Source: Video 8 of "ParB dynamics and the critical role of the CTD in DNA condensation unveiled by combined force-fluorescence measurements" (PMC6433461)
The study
The authors combine lateral magnetic tweezers with TIRF fluorescence microscopy to control the force on single DNA molecules while watching Bacillus subtilis ParB on them. They ask how ParB binding relates to DNA condensation, and what the free C-terminal domain of ParB does to each.

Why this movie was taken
It belongs to the force-change experiments with full-length ParB alone. There are no cells: a single DNA molecule of about 24 kbp, lacking the specific parS site, is anchored to a coverslip at one end and to a 1 µm magnetic bead at the other, and a magnet pulls it sideways. Green is 250 nM ParB labelled with Alexa Fluor 488; the DNA itself is not dyed. Beads can also fluoresce, because extra DNA on them binds ParB. In this series about 1 pN is used as high force and 0.2 pN as low force; the pulling force is increased during this recording, but when is not stated. Single panel, played 5X accelerated, with a printed clock (apparently min:s, 0:0 to 1:56). No scale bar.

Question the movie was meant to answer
How does the ParB-coated DNA respond when the pulling force on it is changed?

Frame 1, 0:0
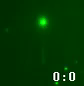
A single DNA molecule is stretched between its surface anchor and the magnetic bead, with ParB thinly spread along it and no sign of condensation. In *B. subtilis*, ParB gathers around parS sites near the origin and helps organise and segregate the chromosome. Each dimer is joined through its C-terminal domains, which also bind DNA without sequence specificity; contacts between dimers can bridge distant segments and compact the DNA. Since this tether lacks parS, its ParB must be bound non-specifically.

The experiment sets bridging against tension. Bridges form when thermal motion brings DNA segments together, and pulling the molecule straight makes such meetings rare and strains any bridges already made. Changing the force therefore asks whether ParB can bind without condensing DNA, and whether condensation can be undone.

Here ParB marks the DNA as a faint, straight line rising from the probable anchor toward the bright bead, several bead widths away, with no compact ParB cluster along it. The line fades near the bead, probably because the DNA climbs out of the thin TIRF excitation layer to reach it, though sparser ParB there is possible. The weak signal could mean low occupancy or shallow illumination. The extended shape suggests that tension is currently winning, but one frame cannot give the force.

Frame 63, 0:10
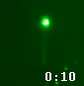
The ParB-bound DNA stays stretched for these ten seconds: the bead keeps its distance from the anchor to within about 1%, and no ParB cluster forms. Bridging is therefore not gaining ground against tension, although sparse occupancy could also keep it weak. No response to a force change is visible yet.

The ParB coat near the anchor brightens by roughly half over the interval while a nearby surface-bound spot fades, so ParB may still be loading onto the DNA; this stretch of DNA settling deeper into the TIRF field would look the same. Farther out the coat hardly brightens, yet it can now be traced almost to the bead, which supports height rather than missing protein as the reason the upper stretch looked dim.

The bead wanders sideways and the DNA pivots about its fixed end, remaining essentially straight. This is probably Brownian motion, with tension in the tether pulling the bead back toward the force axis. The bead also brightens and dims within seconds, most likely as it bobs in the TIRF field, as reported for similar lateral-tweezers tethers (PMC5831119), so this need not mean ParB is binding or leaving.

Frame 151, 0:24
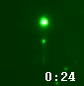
A compact ParB-rich particle joins the DNA, but the molecule does not condense. It appears at 0:13 and for about four seconds is unsettled: it shows up anywhere from about 40% to just over 60% of the way from anchor to bead, on one side of the tether and then the other, and twice drops out of sight. From about 0:17 it sits in line with the DNA, about 55% of the way to the bead, and stays there through 0:24.

The bead keeps its distance from the anchor, so the particle has taken up no detectable length of DNA. A particle that arrives whole, wanders and then locks in place is more likely a preformed ParB aggregate, or a ParB-coated DNA fragment, captured from solution than a bridged cluster grown out of the thin ParB coat. It may have been held loosely, or slid, before a firm attachment formed.

The bead is dim from about 0:13, and particle and bead are both faint near 0:19 before recovering by 0:24. The tether probably rose and fell in the TIRF field, so this brightening is not by itself evidence of ParB accumulation. With extension unchanged, no force response is evident.

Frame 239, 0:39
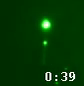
The ParB-bound DNA is beginning to shorten slightly, which is the opposite of what a rise in force would do. The bead sits 6–7% closer to the anchor by 0:39, having moved in mainly around 0:29 and again near the end, with a pause between.

The loss is uneven. DNA between the anchor and the attached particle shortens by roughly 8–10%, but the DNA between particle and bead by only about 3–4%. A simple drop in tension should draw in both stretches in the same proportion, so something local probably contributes: ParB bridges on the anchor side, the particle drawing in DNA there, or the particle slipping slightly toward the anchor. The bead's sideways swing has not clearly widened, so lower tension is not yet visible, though a modest fall is not excluded. With so small a change and no new cluster, condensation is not established.

The particle flickers, but compared at moments when the bead is equally bright it gains about a quarter over the interval. Height in the TIRF field can still account for this; some gain of ParB or DNA is possible.

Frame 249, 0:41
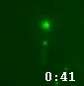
The ParB-bound DNA holds its length over these two seconds, so the slight shortening seen by 0:39 has neither continued nor reversed. Bead and attached particle stay at nearly the same distances from the anchor, wobbling only as they did before. This is too short a time to choose between slightly lower tension, thermal drift and a few scattered bridges, but runaway condensation is not under way, and no rise in force is evident.

The bead and particle dim, recover around 0:40 and are dim again at 0:41, while the DNA near the anchor and the surface-bound spots stay about as bright. ParB leaving and rebinding together at two separate places within a second is unlikely. More probably the tether is tilting about its anchor, lifting its outer parts through the TIRF field, so the dimming at 0:41 should not be read as the particle losing ParB.

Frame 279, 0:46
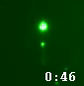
The ParB-bound DNA has probably shortened a little more: the bead holds its distance from the anchor until about 0:43, then sits 3–4% closer through 0:46, for a total of roughly a tenth since the start. The attached particle moves in with it and keeps the same fractional position, so this time DNA is being lost from both halves alike. That fits a slight loss of tension or scattered ParB bridges, and argues against a single cluster reeling in the tether from one end. The step is only somewhat larger than the bead's own jitter, and no new ParB cluster appears, so condensation remains unproven and there is no sign of a force increase.

At 0:42 the bead is bright while the particle is dim, so rigid tilting of the tether cannot explain all the flicker, as I suggested earlier. The DNA probably also bends between its ends, moving the particle through the TIRF field separately from the bead. The particle's quick recovery argues against lasting ParB loss.

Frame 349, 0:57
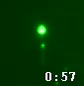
The ParB-bound DNA is now shortening steadily, but the tension on it also appears to be falling, so condensation is not yet shown. The bead creeps toward the anchor through 0:51, pauses briefly, then moves faster from 0:53 to 0:57. It ends about 9% closer, nearly a fifth closer than at the start. This one-way trend exceeds the bead's jitter, so a thermal excursion no longer fits.

Over the same seconds the bead swings sideways more widely than at the start, roughly half as wide again for its distance from the anchor. The wider the swing of a given length of tether, the weaker the pull, so the force has probably dropped to about half its opening value, by a magnet drawing back gradually. Weaker tension by itself shortens flexible DNA, and it also lets segments meet, so ParB bridges trapping small loops may be adding to the loss.

The stretches on either side of the particle each shorten by about 8%, as both a fall in tension and bridges scattered along the molecule would predict. At 0:53 the particle goes from its brightest so far to faint and back within about a second, which is movement through the TIRF field; it is probably not gathering the missing DNA.

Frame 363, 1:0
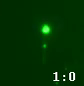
Shortening has paused: the ParB-bound DNA ends these three seconds about as long as it began, still roughly a fifth shorter than at the start. The bead drifts about 3% outward at 0:58 and is back by 0:59, an excursion no larger than its jitter. Whatever shortened the tether is therefore holding, but not advancing, whether that is a weaker pull or ParB bridges resisting the tension that remains. A lasting rise in force should have carried the bead outward and kept it there, so none is evident.

The particle keeps its place along the tether to within the jitter, just over halfway, so neither side is visibly condensing ahead of the other. It brightens, dims, recovers and dims again within three seconds, which fits movement through the TIRF field better than ParB exchange. It shows no sign of growing into a condensed cluster.

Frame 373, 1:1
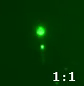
The ParB-bound DNA keeps its length for most of this second, then the bead ends about 5% closer to the anchor. That step is seen only at the last moment and barely exceeds the bead's recent jitter, so it does not yet show that shortening has resumed after the pause. The stretches on either side of the particle shorten about equally, which fits a change along the whole tether.

As it moves in, the bead swings to the other side of the force axis, and the particle follows by a little over half as much, so the DNA pivots almost straight about its anchor. The swing spans close to a fifth of the tether's length within a second, about twice as wide as in the opening seconds. Tension is the only thing pulling the bead back to the axis, so it has probably weakened further. A rise in force should lengthen the tether and narrow its swings, and neither is seen. The particle ends brighter while the bead dims, again suggesting independent height changes rather than ParB gathering there.

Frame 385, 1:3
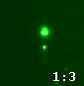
The ParB-bound DNA stretches and recoils like a loose spring, around a length that is now a little shorter than during the pause. The bead moves 3–4% farther from the anchor early in the interval, falls to about 5% inside its starting distance near the end, then partly recovers, finishing within about 2% of where it began. Its average is near 77% of the opening extension, against 81–82% around 1:0, so much of the inward step at 1:1 has been kept. A weaker pull or added ParB bridges would both do this, and the brief extension is not evidence of higher force.

The particle follows these movements, staying just over halfway along the tether. Both halves therefore still lengthen and shorten in proportion, suggesting that flexible DNA remains on each side rather than one stiff, collapsed segment.

The particle fades at 1:2 while the bead dims less, then regains its former brightness by 1:3. That again fits independent movement in TIRF depth, with no lasting gain or loss of ParB.

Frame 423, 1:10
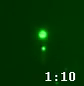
The ParB-bound DNA keeps shortening, under a pull that now looks much weaker than at the start. The bead creeps inward through 1:5 and into 1:7, makes a quicker step between 1:7 and 1:9, then holds. It ends about 8% closer to the anchor, so the DNA has lost close to 30% of its starting extension.

The bead's sideways swing is about three times wider, as an angle, than in the opening seconds. That corresponds to roughly a quarter of the starting tension, close to the low force of this series, and a worm-like-chain estimate gives less than a 20% loss for bare DNA from that drop alone. The extra loss is probably ParB bridging, each bridge trapping slack that thermal motion briefly supplies, but the force estimate is too rough to prove it. No force increase is evident.

The DNA between particle and bead shortens first, while the particle barely moves; the anchor side loses most of its length during the later step. This sequence suggests bridges arising at separate sites, although each change is close to the jitter. By the end, both halves are shorter. The particle dims at 1:5 and again late in 1:7, then recovers without lasting growth, so it is probably not collecting the missing DNA.

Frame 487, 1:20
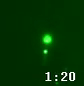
The ParB-bound DNA shortens further, again in uneven steps. After a brief outward excursion at 1:11, the bead moves to roughly 6% inside its 1:10 position by 1:15, hovers around there through 1:19, then drops inward by about a tenth at 1:20. Before that last drop the tether has lost about 35% of its starting extension; the drop takes it past 40%, but it has been seen only once and may partly recoil.

The bead now swings about as widely as at any time so far, which puts the tension near a sixth of its starting value, about the low force of this series. By a worm-like-chain estimate that would shorten bare DNA by only about a fifth to a quarter, so ParB bridges locking in slack are the likeliest cause of the rest. Direct evidence of individual bridges is lacking, and there is no sign of higher force.

The particle moves in with the bead and remains about halfway along, so both stretches lose DNA. A ParB coat still runs from it to the anchor, suggesting bridges scattered along the molecule rather than one collapsed cluster, as reported for ParB condensation in this kind of assay (PMC5831119). The particle dims at 1:11 and 1:15 and is bright again by 1:20, so lasting ParB gain is unproven.

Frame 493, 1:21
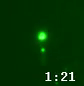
The ParB-bound DNA recoils outward, so the sharp drop at 1:20 was not a locked-in condensation step. Within about a second the bead moves steadily away from the anchor, gaining roughly 11–13% and returning close to the length held before that drop, so the lasting loss is about 35% of the starting extension. The particle moves out in proportion, so both stretches lengthen together. Flexible DNA still behaves as a spring on each side of the particle, and no single cluster is seen unravelling.

Most probably this is a large thermal excursion relaxing, which the weak tension allows, though a few weak ParB bridges may have broken. A rise in force would start the same way, but the tether has only regained its recent length and the bead still swings across the force axis, so this must persist or grow to count. The particle dims slightly while the bead stays bright, as in earlier height changes.

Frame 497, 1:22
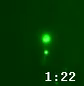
The ParB-bound DNA springs back inward, so the outward recoil at 1:21 has not lasted and was probably thermal motion rather than the start of a force increase. In well under a second the bead first slides across the force axis at nearly constant distance from the anchor, then moves about 7–8% closer, giving back most of what it had just gained. A sustained higher force should have held it out and narrowed its sideways swing.

Almost all the shortening lies between the particle and the anchor, while the DNA between particle and bead barely changes. That departs from the proportional stretching seen at 1:21, but one brief movement cannot show ParB bridges forming on the anchor side; bending or tilting of that flexible stretch could explain it.

The particle dims, then brightens sharply as the bead dims slightly, again more like separate height changes in the TIRF field than ParB gathering.

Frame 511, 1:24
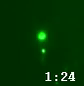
The ParB-bound DNA keeps breathing around a strongly shortened state, with neither condensation nor extension clearly advancing. The bead drifts about 6% outward, falls back at 1:23 to slightly inside its starting distance, then moves out again. It ends about 11% farther from the anchor, close to the length reached at 1:21, leaving the tether about a third shorter than at the start. Repeated recoil to this length suggests that the deeper contractions since 1:20 were mostly thermal excursions.

The one-sided change at 1:22 has not reversed. Both stretches lengthen as the bead moves out, but the particle, just over halfway along until 1:21, stays at about 48% of the way to the bead throughout this interval. A passing bend would have relaxed. Either DNA on the anchor side was locked up by ParB bridges, or the particle slipped toward the anchor by a few percent of the tether; the frames cannot say which.

The latest extension could begin a force increase, but it does not exceed recent lengths and the bead still swings across the force axis. The particle weakens at 1:24 and brightens again at once, consistent with movement in TIRF depth.

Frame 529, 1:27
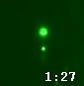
The ParB-bound DNA is now being drawn out, and this is the first extension that looks like a rise in pulling force. After holding still until about 1:25, the bead moves outward and keeps going with no recoil, ending about 15% farther from the anchor. The tether is now about a quarter shorter than at the start, back to the length it had around 1:4. Bead, particle and DNA also line up more closely along the force axis and swing less, as stiffer tension should produce.

The stretches on either side of the particle lengthen by similar amounts, so the pull is acting along the whole molecule. The gradual course could reflect a slowly moving magnet, or scattered ParB bridges giving way one after another; spontaneous bridge loss at constant force is less likely but possible. The particle and the faint ParB coat toward the anchor remain, so the DNA is extending without visibly shedding its ParB.

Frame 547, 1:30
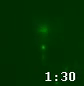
The ParB-bound DNA keeps extending and does not recoil, which strengthens the case for a rise in pulling force. The bead moves about 7% farther from the anchor, in small gains through 1:29 and then little more, leaving the tether about 18% shorter than at the start. The sideways swing stays small, as higher tension should produce. Length returning gradually rather than in one jump fits a slowly rising force, probably with scattered ParB bridges giving way; in earlier tweezers work ParB-condensed DNA pulled open in many small steps over seconds to minutes (PMC4333373). The frames cannot separate simple stretching of the DNA from bridge rupture.

The bead dims abruptly at 1:29 and is faint by 1:30, while the particle fades less and the ParB coat near the anchor stays visible. Dimming that grows with distance from the anchor suggests the tether is tilting upward out of the TIRF field, perhaps because the magnet also lifts the bead. Force-driven ParB loss is a poorer explanation, because the extra DNA on the bead should not be under the tether's tension.

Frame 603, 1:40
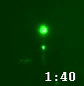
The ParB-bound DNA has settled at a new, longer length: the bead holds its distance from the anchor to within 1–2% for ten seconds. It still swings sideways, but less than half as widely as an angle as around 1:20 and not much more than in the opening seconds. That strongly supports a sustained higher force, probably back to well over half of the starting tension. Condensation is no longer advancing, as expected if tension keeps DNA segments too far apart to bridge.

The tether nevertheless remains about 18–19% shorter than at the start, and bare DNA at this tension should be only a few percent short. Some ParB bridges have therefore probably survived. The deficit is concentrated between anchor and particle, which is about 30% shorter than when the particle docked, against about 7% on the bead side, although slippage of the particle could exaggerate the contrast.

The bead is mostly dim, with brief flashes at about 1:31 and 1:36 and more from 1:37, and the particle brightens with it while the ParB coat near the anchor barely changes. The bead is therefore bobbing near the edge of the TIRF field, which weakens lasting ParB loss as an explanation. ParB remains on DNA that is not condensing further. A faint elongated ParB-labelled object beside the tether at 1:40 is probably drifting in solution, and has not docked.

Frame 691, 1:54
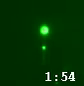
The ParB-bound DNA holds its extended length with ParB still on it, but at 1:48 the bead abruptly stops moving, so only the first half of this interval tests the force. Until 1:47 the bead swings sideways as before at a steady distance from the anchor, about 19% short of the start, and no condensation resumes. From 1:48 its sideways swing falls about tenfold within a frame or two, it rests slightly off the force axis, and its brightness becomes bright and steady. A higher pull cannot explain this, because the DNA would lengthen and it does not. The bead has most probably stuck to the coverslip, and its fixed distance then says little about tension or bridging.

The particle also quietens, but still trembles slightly about halfway along, as expected for DNA now held at both ends. The faint ParB coat persists toward the anchor, so ParB can occupy DNA that is not condensing.

The missing length is not released before the bead stops, so bridges strong enough to survive this force probably hold it, though a final force below the starting one may contribute. The bead's dimness at 1:45–1:47 before its final brightening again fits height in the TIRF field rather than ParB loss. The elongated object is gone by 1:42, confirming that it never docked.

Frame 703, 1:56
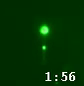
The ParB-bound DNA does not visibly change in these last two seconds, but the bead is still motionless, probably stuck to the coverslip since 1:48, so its constant distance from the anchor is no longer evidence that the force holds the molecule out. The faint ParB coat toward the anchor persists, although these may not be the same molecules throughout, since free ParB in solution could replace any that leave. The particle dims slightly at 1:55 and recovers, as it has repeatedly.

Over the whole recording, the tether shortened in irregular steps while the bead's widening swing showed its tension falling, then lengthened within about five seconds from 1:25 as the swing narrowed, and stayed extended with ParB still on it. The simplest reading is that tension opposes ParB bridging more than it opposes ParB binding. Reversal was only partial: the tether stops about a fifth short of its starting length, more than the modest difference between first and last tension should leave, so some bridges have probably survived.

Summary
ParB dimers bind DNA non-specifically and can bridge distant segments, so bridging competes with the pull on the tether. At 0:0 a thin ParB coat lies along an extended DNA molecule. A compact ParB particle arrives at 0:13, wanders along and beside the tether, and from about 0:17 stays roughly halfway along.

Until about 0:24 the length hardly changes. The tether then shortens in irregular creeps and pauses, by about a tenth at 0:46, a fifth at 1:0, 30% at 1:10 and about 35% by 1:16–1:24, with excursions past 40%. Over the same time the bead's sideways swing, as an angle, widens about threefold, so tension probably falls gradually to about a sixth of its opening value. That alone should shorten bare DNA by a fifth to a quarter; scattered ParB bridges probably account for the rest.

From about 1:25 the molecule lengthens over five seconds and its swing shrinks, as expected when force rises. It then holds about 19% short of its starting length, with ParB visible on it. At 1:48 the bead stops moving, most likely stuck to the glass.

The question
The movie answers partly. When the pull apparently rises, the ParB-coated DNA extends within about five seconds and stops shortening, but keeps its ParB. The clearest evidence is the shortened, widely swinging tether at 1:24 against the longer, steadier one at 1:30–1:47. Tension therefore opposes bridging more visibly than binding, and reversal is incomplete: less than half to about half of the lost length returns.

Three things stay open: the forces are inferred from bead motion, simple stretching cannot be fully separated from bridge rupture, and TIRF height changes prevent measuring ParB occupancy. In companion recordings from this study, ParB alone pulled a tether in almost to its anchor within about ten seconds, whereas with excess free C-terminal domain the tether shortened by slightly under a fifth and stopped. The loss here lies between the two.

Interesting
1. The ParB particle slips from about 55% to 48% of the way to the bead, mostly early and then abruptly near 1:22, and its brightness rises by roughly half before levelling off. It may be a docked aggregate that draws in or bridges nearby DNA, or one that slides; height changes could also add to the brightening. A DNA stain, or position markers on the DNA, would distinguish these.

2. The extended tether stops about 19% short, and nearly all the deficit lies between anchor and particle. The final swing suggests about two thirds or more of the starting tension, which should leave bare DNA only a few percent short, so surviving bridges are likely. Calibrated force cycles with and without ParB, then added free C-terminal domain, would test this.

3. ParB-labelled spots on the glass fade during the movie, while the particle, bead and faint DNA coat remain visible. Stuck ParB may bleach while DNA-bound ParB is replaced from solution. Confidence is low, because TIRF depth varies and unbinding could also remove surface spots. Photobleaching recovery on the tether, or switching to ParB carrying a second dye under constant force, would measure exchange.

